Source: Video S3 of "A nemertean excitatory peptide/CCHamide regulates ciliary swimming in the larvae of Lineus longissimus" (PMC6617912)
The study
The authors examine excitatory peptide (EP), a neuropeptide, in the nemertean Lineus longissimus. They look at its sequence, receptor and expression, and soak the planktonic, ciliated pilidium larvae in synthetic EP to test what it does to them.

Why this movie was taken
It belongs to the recordings of cilia on single larvae, here with a high dose of peptide. A 2–3 week old larva is held at its apical tip by suction on a pulled glass holding pipette (top of each panel), between slide and cover slip in seawater. Transmitted-light microscopy, greyscale, no fluorescent marker. Two panels side by side: left, labelled "control"; right, labelled "high EP concentration" (50 µM). Whether EP1 or EP2 was used is not stated. Ciliary bands run along the edges of the larval lobes and lappets. The study's ciliary recordings were made at 50 frames per second; playback speed and scale are not given, and no clock is printed.

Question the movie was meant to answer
How do the cilia of the larva look and move with a high concentration of EP, compared with control conditions?

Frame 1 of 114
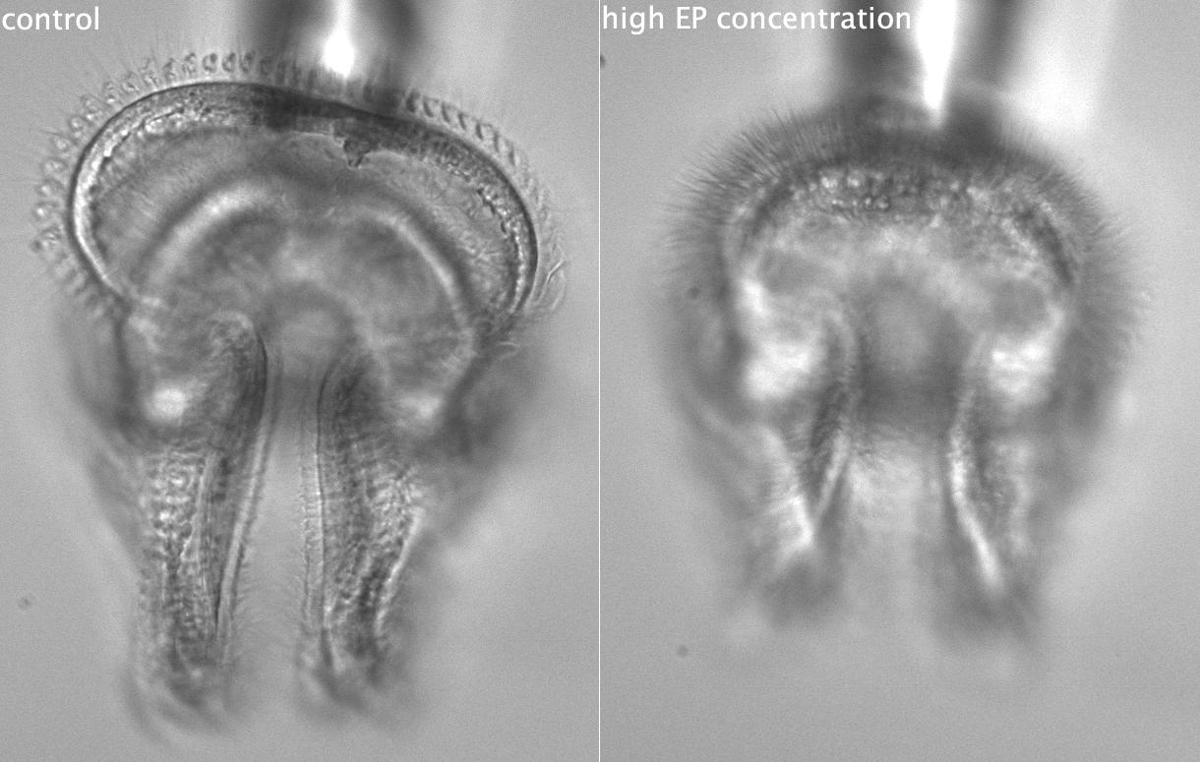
A pilidium is a hollow, gelatinous, helmet-shaped larva whose ciliated epithelium drives swimming and whose ciliary bands, along the lobes and hanging lappets, also draw food toward the mouth. Each cilium's dynein motors bend it; when neighbours beat slightly out of phase, metachronal waves travel over the epithelium. In pilidia generally, nerves run beneath the bands and muscle fibres can pull in the lobes and lappets. A peptide could therefore act on cilia, muscle or both, directly or through neurons. EP-type peptides excite muscle in annelids; this experiment asks what 50 µM EP does to the cilia.

The control larva holds its dome broad and its lappets long. Cilia over the dome are caught in evenly spaced curls, and similar repeats line the lappets, as expected of metachronal beating frozen at one instant. In EP, the dome's cilia instead stand out as a dense, fairly straight fringe without those repeats, suggesting that coordinated beating is lost or arrested, though one still cannot show motion. The body is also more compact, with shorter lappets and a thicker-looking, granular dome wall, probably because muscles have contracted and bunched the epithelium. Differences in orientation, larval size or the softer focus could contribute.

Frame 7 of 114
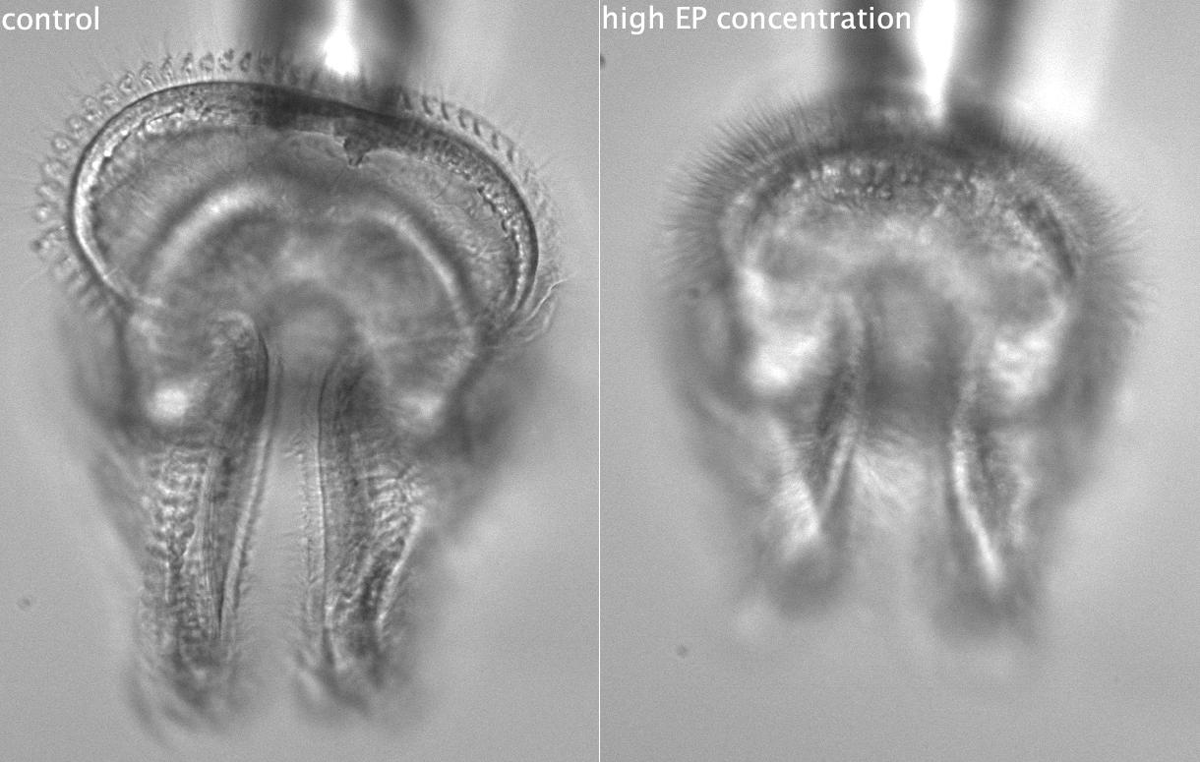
The control larva keeps its cilia beating in a strict metachronal order while its muscles hold the body steady. The curls along the dome jump by about half their spacing from one frame to the next and return every second frame, and the lappet pattern alternates in nearly the same rhythm. Such coarse sampling of a fast beat hides the wave's true direction and rate. Long straight shafts also stand out at one lower dome margin, now further out, now closer to the body, as wave crests passing along the margin would.

In EP, the dome cilia stay extended as a bristle-like fringe without curls or a travelling wave. They are not still, however: single shafts change their lean and clustering in each frame, with no repeat. This favours lost coordination with small, irregular movements over a complete halt, and no shaft is seen folding into the curl that a full recovery stroke would need. The dome wall and lappets move up slightly together toward the pipette, which looks more like rocking of the held larva than a new contraction.

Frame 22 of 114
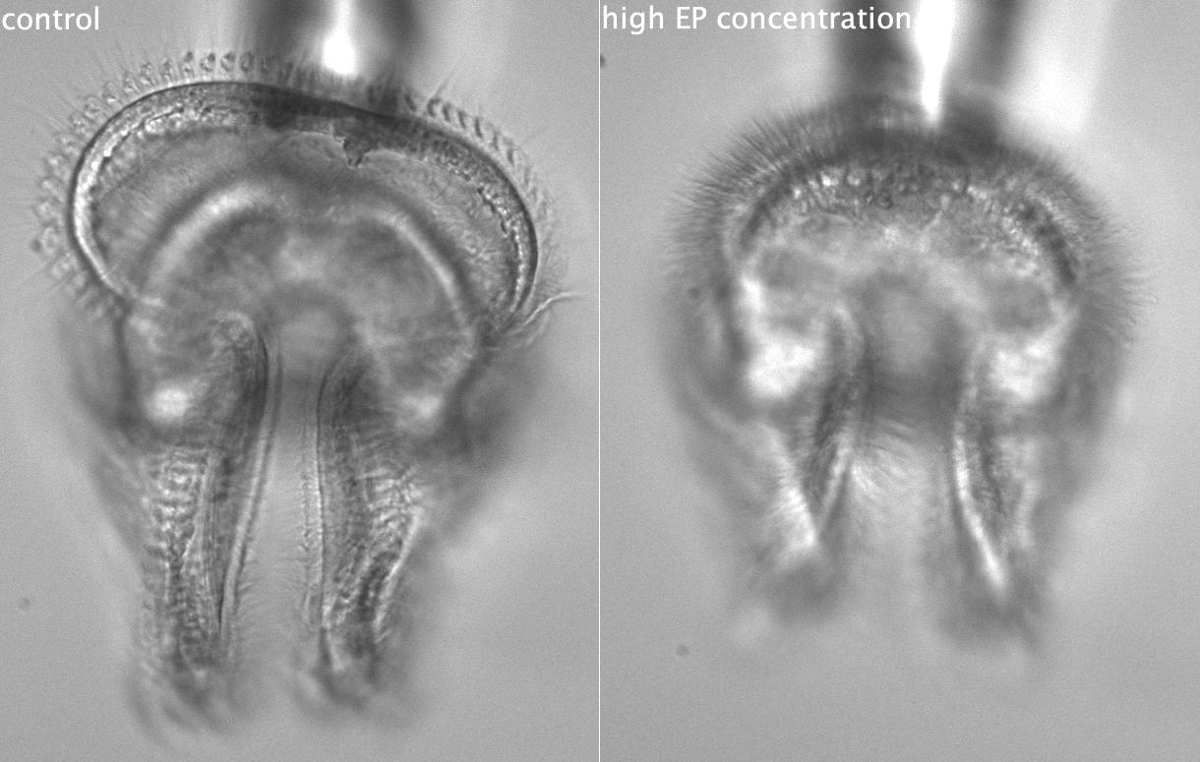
The control larva's cilia keep cycling while its body holds still, so the beating needs no help from muscle. The dome curls keep their spacing and alternate between two arrangements in successive frames. The long shafts at the lower dome margin appear extended or folded at changing places, so they are probably ordinary band cilia caught in their outward stroke as wave crests pass, not one tuft swinging alone.

Under EP, the dome cilia remain extended, but their lean and grouping change irregularly between frames and no wave forms. The lack of recovery over this interval fits a sustained loss of the coordinated beat, with the motors perhaps still driving small bends. Cilia between the lappets also shift a little without repeating. The larva first edges further toward the pipette and then swings back by about 2% of its body length, while the pipette does not move. It is therefore rocking or tilting on its holder; lappet length barely changes, so if its compact shape reflects muscle contraction, that contraction is being held rather than deepening.

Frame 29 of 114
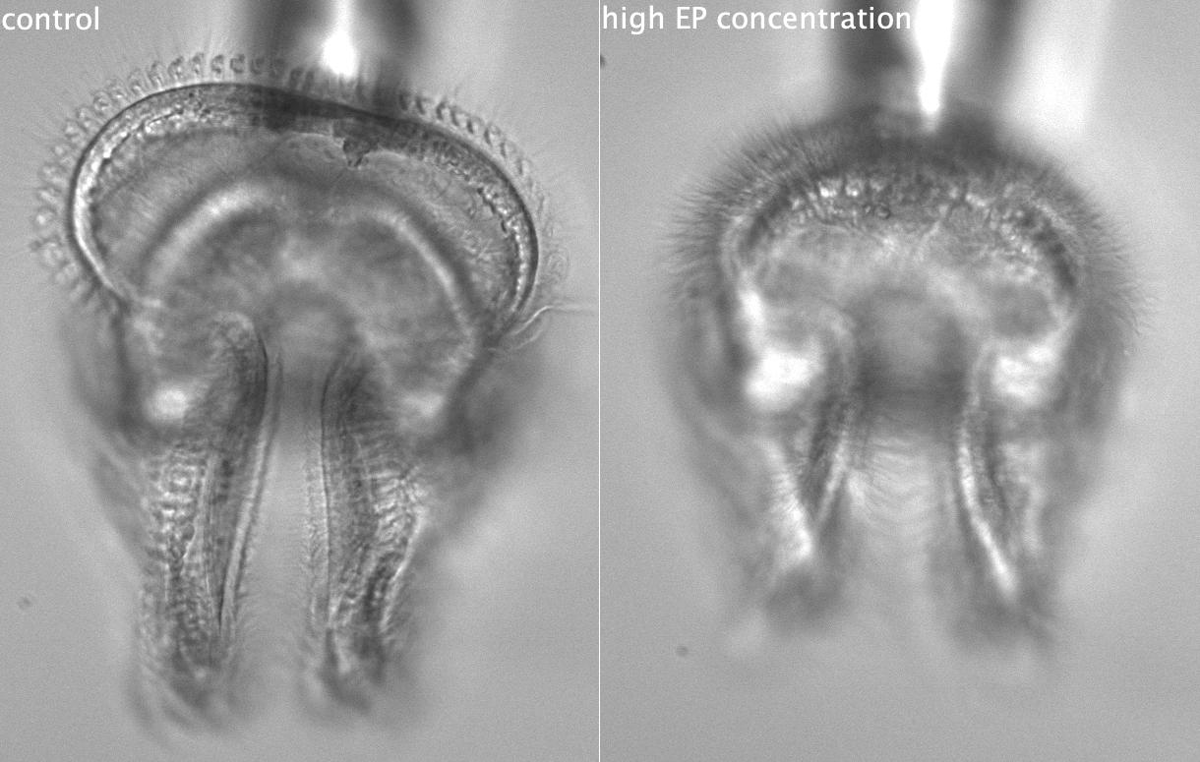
Under EP, neither the dome nor the gap between the lappets shows a metachronal wave. The dome still carries its bristle-like fringe, whose shafts change lean irregularly. Between the lappets, the splayed cilia give way to curved, fairly evenly spaced lines, but this region is out of focus and the lines mostly keep their order as they shift with the body. A metachronal beat should make such rows alternate or travel, as the control's do. Neighbouring cilia resting in similar curved postures could therefore produce them, although small movements within the rows are likely.

The EP larva drifts a little further away from the pipette, continuing its slow rocking, and its dome and lappets keep their overall shape, so no new contraction is evident. The control's dome waves and the long shafts at its lower margin keep cycling, showing that being held on the pipette does not by itself stop dome cilia.

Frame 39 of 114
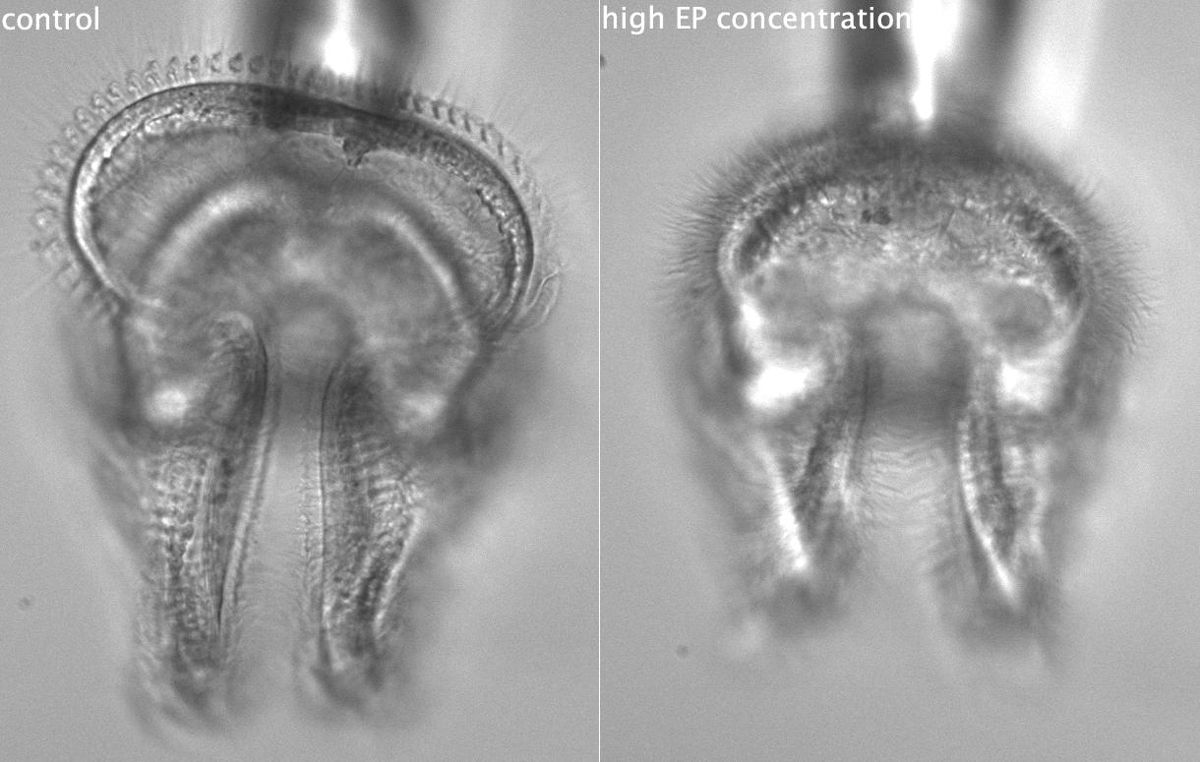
The control larva makes a brief movement of its body while its cilia go on beating. One flank of its dome is drawn inward and both lappets shift sideways within about three frames, then ease back over roughly the next ten, while the holding pipette does not move. This is probably a short muscle twitch. The metachronal curls persist through it, so the ciliary wave does not depend on a quiet body.

The EP larva makes no comparable movement. From a few frames before the current one, the inner lappet edges, the arch and the pipette begin to change appearance together, so a gradual refocusing explains the sharper view better than a tilt or contraction. The dome cilia still form an extended fringe that wavers without metachronal repeats. Cilia along the inner lappet margins now appear as wavy rows reaching into the gap. Their details shift between frames, which supports small movements there but not a coordinated beat, since no row can be followed as a wave.

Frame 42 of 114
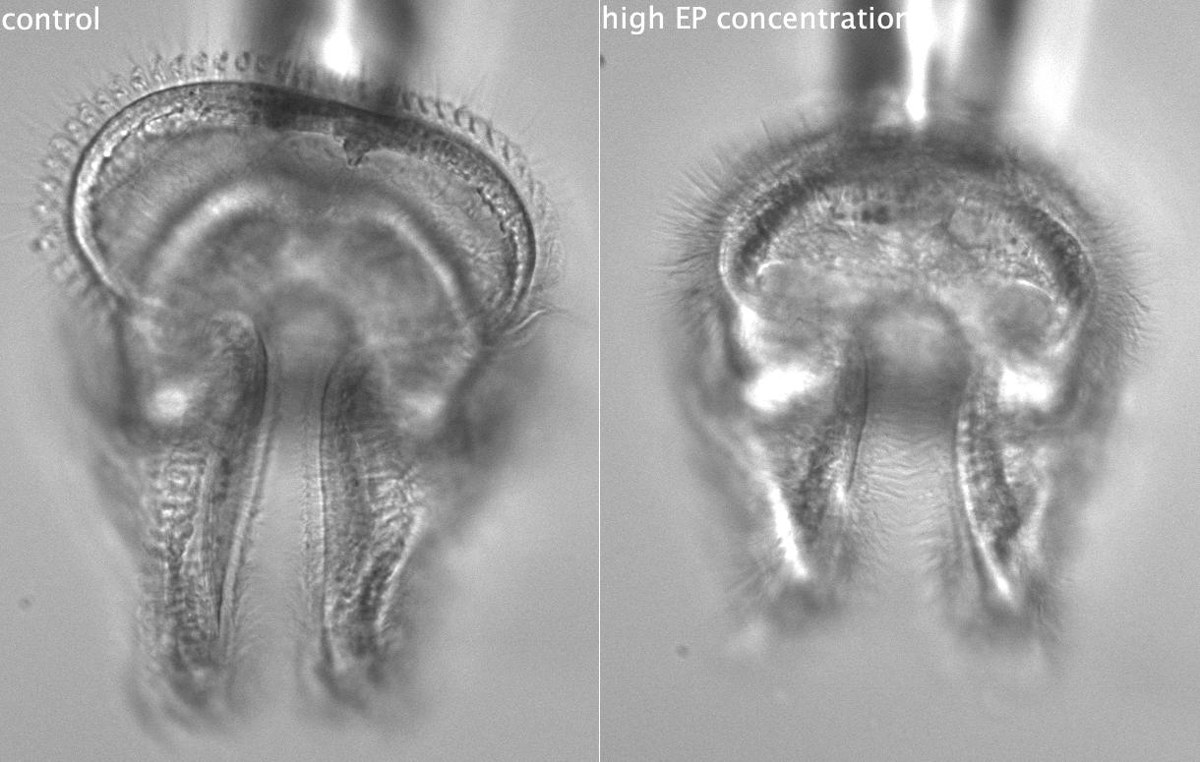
The EP larva's dome cilia stay outstretched, and the view now resolves many of them one by one. Along the upper flank of the dome they stand as separate, nearly straight bristles, with neither the control's regular curls nor a travelling wave. The missing metachronal pattern is therefore unlikely to be just an effect of blur. In a metachronal beat some cilia should be curled in recovery at any instant; none is seen here, so complete strokes are probably absent, whether EP acts through nerves or directly on the ciliated cells. The bristles still change lean between frames, so their motors need not be silent.

The dome wall and internal edges continue to sharpen while the body outline stays put and the pipette's appearance changes too, which favours refocusing. Wavy rows between the lappets shift in detail without any sign of a regular beat.

In the control, the dome waves persist, and the long shafts at the lower margin stand further out and closer in on alternate frames.

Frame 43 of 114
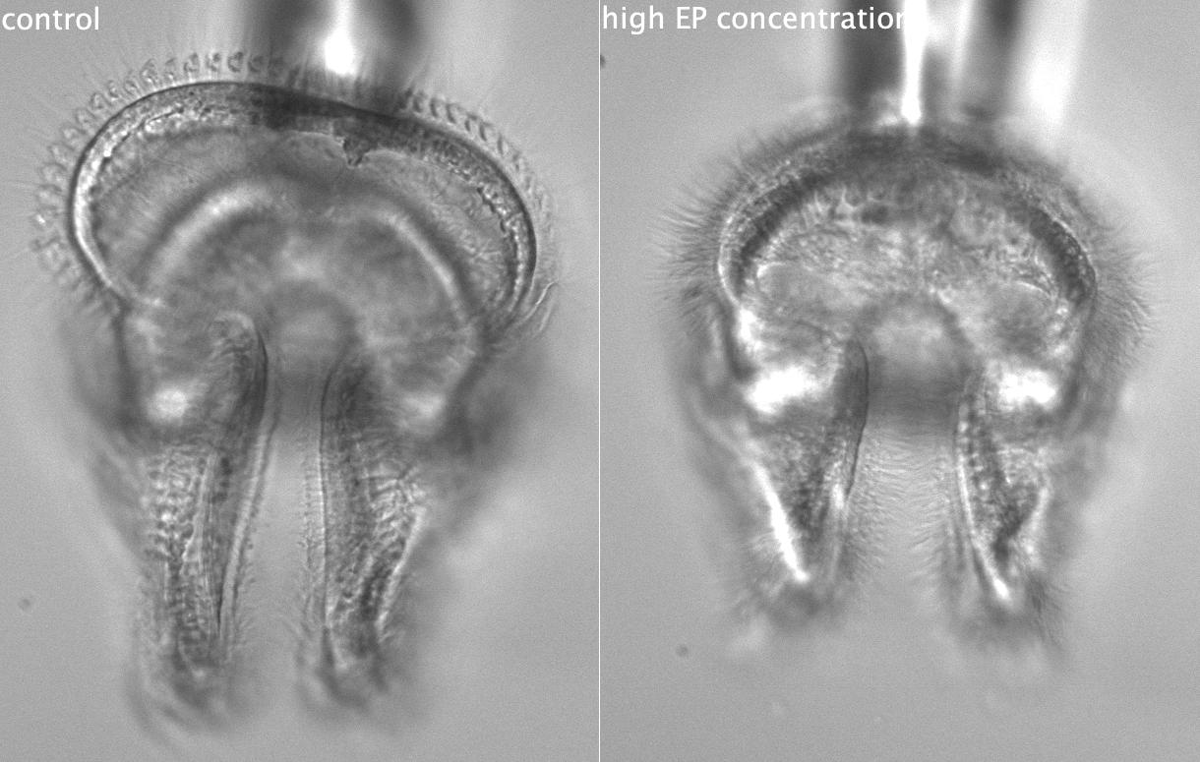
The EP larva's dome cilia stay extended while the optical section through its body shifts again. The outstretched bristles along the side of the dome keep their straight form and show no metachronal curls. Those higher on the flank blur as the granular dome epithelium beneath them comes into view. The larva's outline and lappet length are essentially unchanged and the pipette changes appearance as well, so this is probably a change of focus, not muscle shortening. The softer fringe there should not be read as cilia starting to beat.

Between the lappets, the wavy rows that spanned the gap give way to finer fringes reaching in from each margin. The new focal depth accounts for much of this, so this single step says little about how those cilia move.

In the control, the dome waves persist, and the long shafts at the lower margin lie closer to the body than one frame earlier, as the next phase of the beat brings different cilia into their outward stroke.

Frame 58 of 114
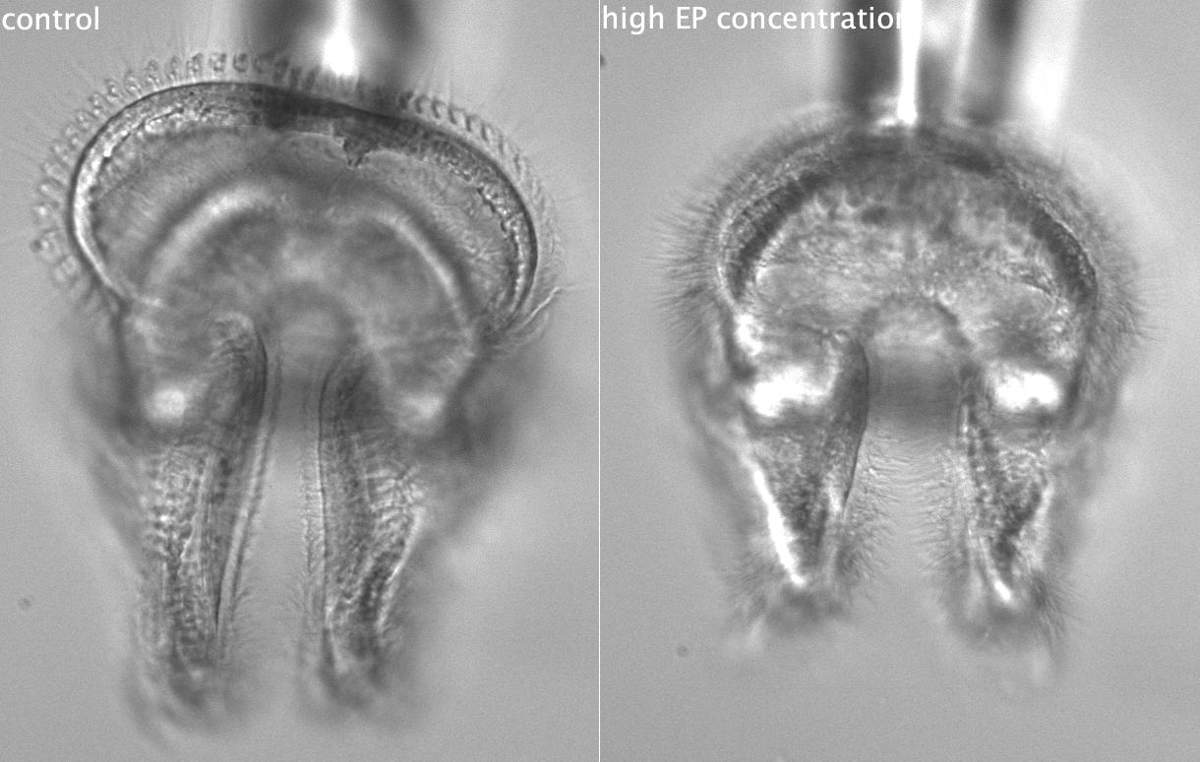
Under EP, the cilia waver without beating in step. With focus and body now almost still, the dome cilia remain outstretched, with no curls or travelling wave, yet single shafts lean, cross and cluster differently in each frame. Between the lappets, fine cilia reach in from both margins; their general slant lasts, but the individual rows rearrange from one frame to the next while the lappet edges beside them hold steady. The changes do not repeat, unlike the control's alternation every second frame. This fits cilia that bend by small, irregular amounts, each on its own, rather than a stopped beat or a weak metachronal one. Without shared strokes, neighbouring cilia would also lose much of the flow that helps keep them in phase; that is a guess here.

The EP larva's dome outline and lappet length hold steady, so no new contraction is visible. In the control, the dome curls keep changing phase in their strict rhythm, while its muscles hold the body still.

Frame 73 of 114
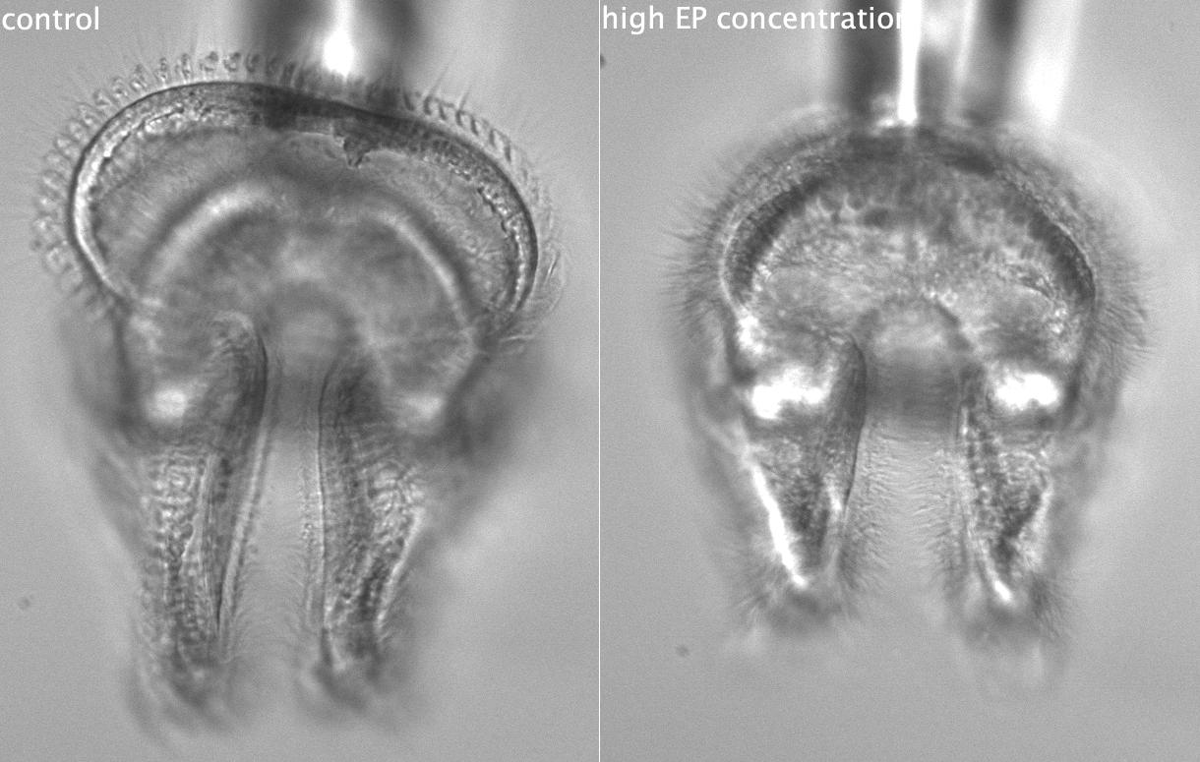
The EP larva's cilia keep wavering irregularly, and the steady focus and body make this a clean test. The dome keeps its outstretched fringe; some clusters of shafts can be followed for many frames, but their lean and tips shift each time. The fine cilia reaching in from both lappet margins keep their general slant while the single rows rearrange from frame to frame. Neither region curls, repeats or passes on a wave, so what is lost is the full, coordinated stroke rather than all movement. EP1 and EP2 are reported to raise beat frequency in this species, and neuropeptides in annelid larvae can either speed cilia or alter their arrests (PMC7017327). This high dose may push the ciliated cells or their nerves past that normal response, but the movie cannot test the route. A free larva with such cilia would probably lose thrust and feeding current.

The EP larva neither shortens nor relaxes, so any muscle contraction behind its compact shape is sustained. In the control, the dome waves and the shafts at the lower margin keep cycling, changing position in every frame.

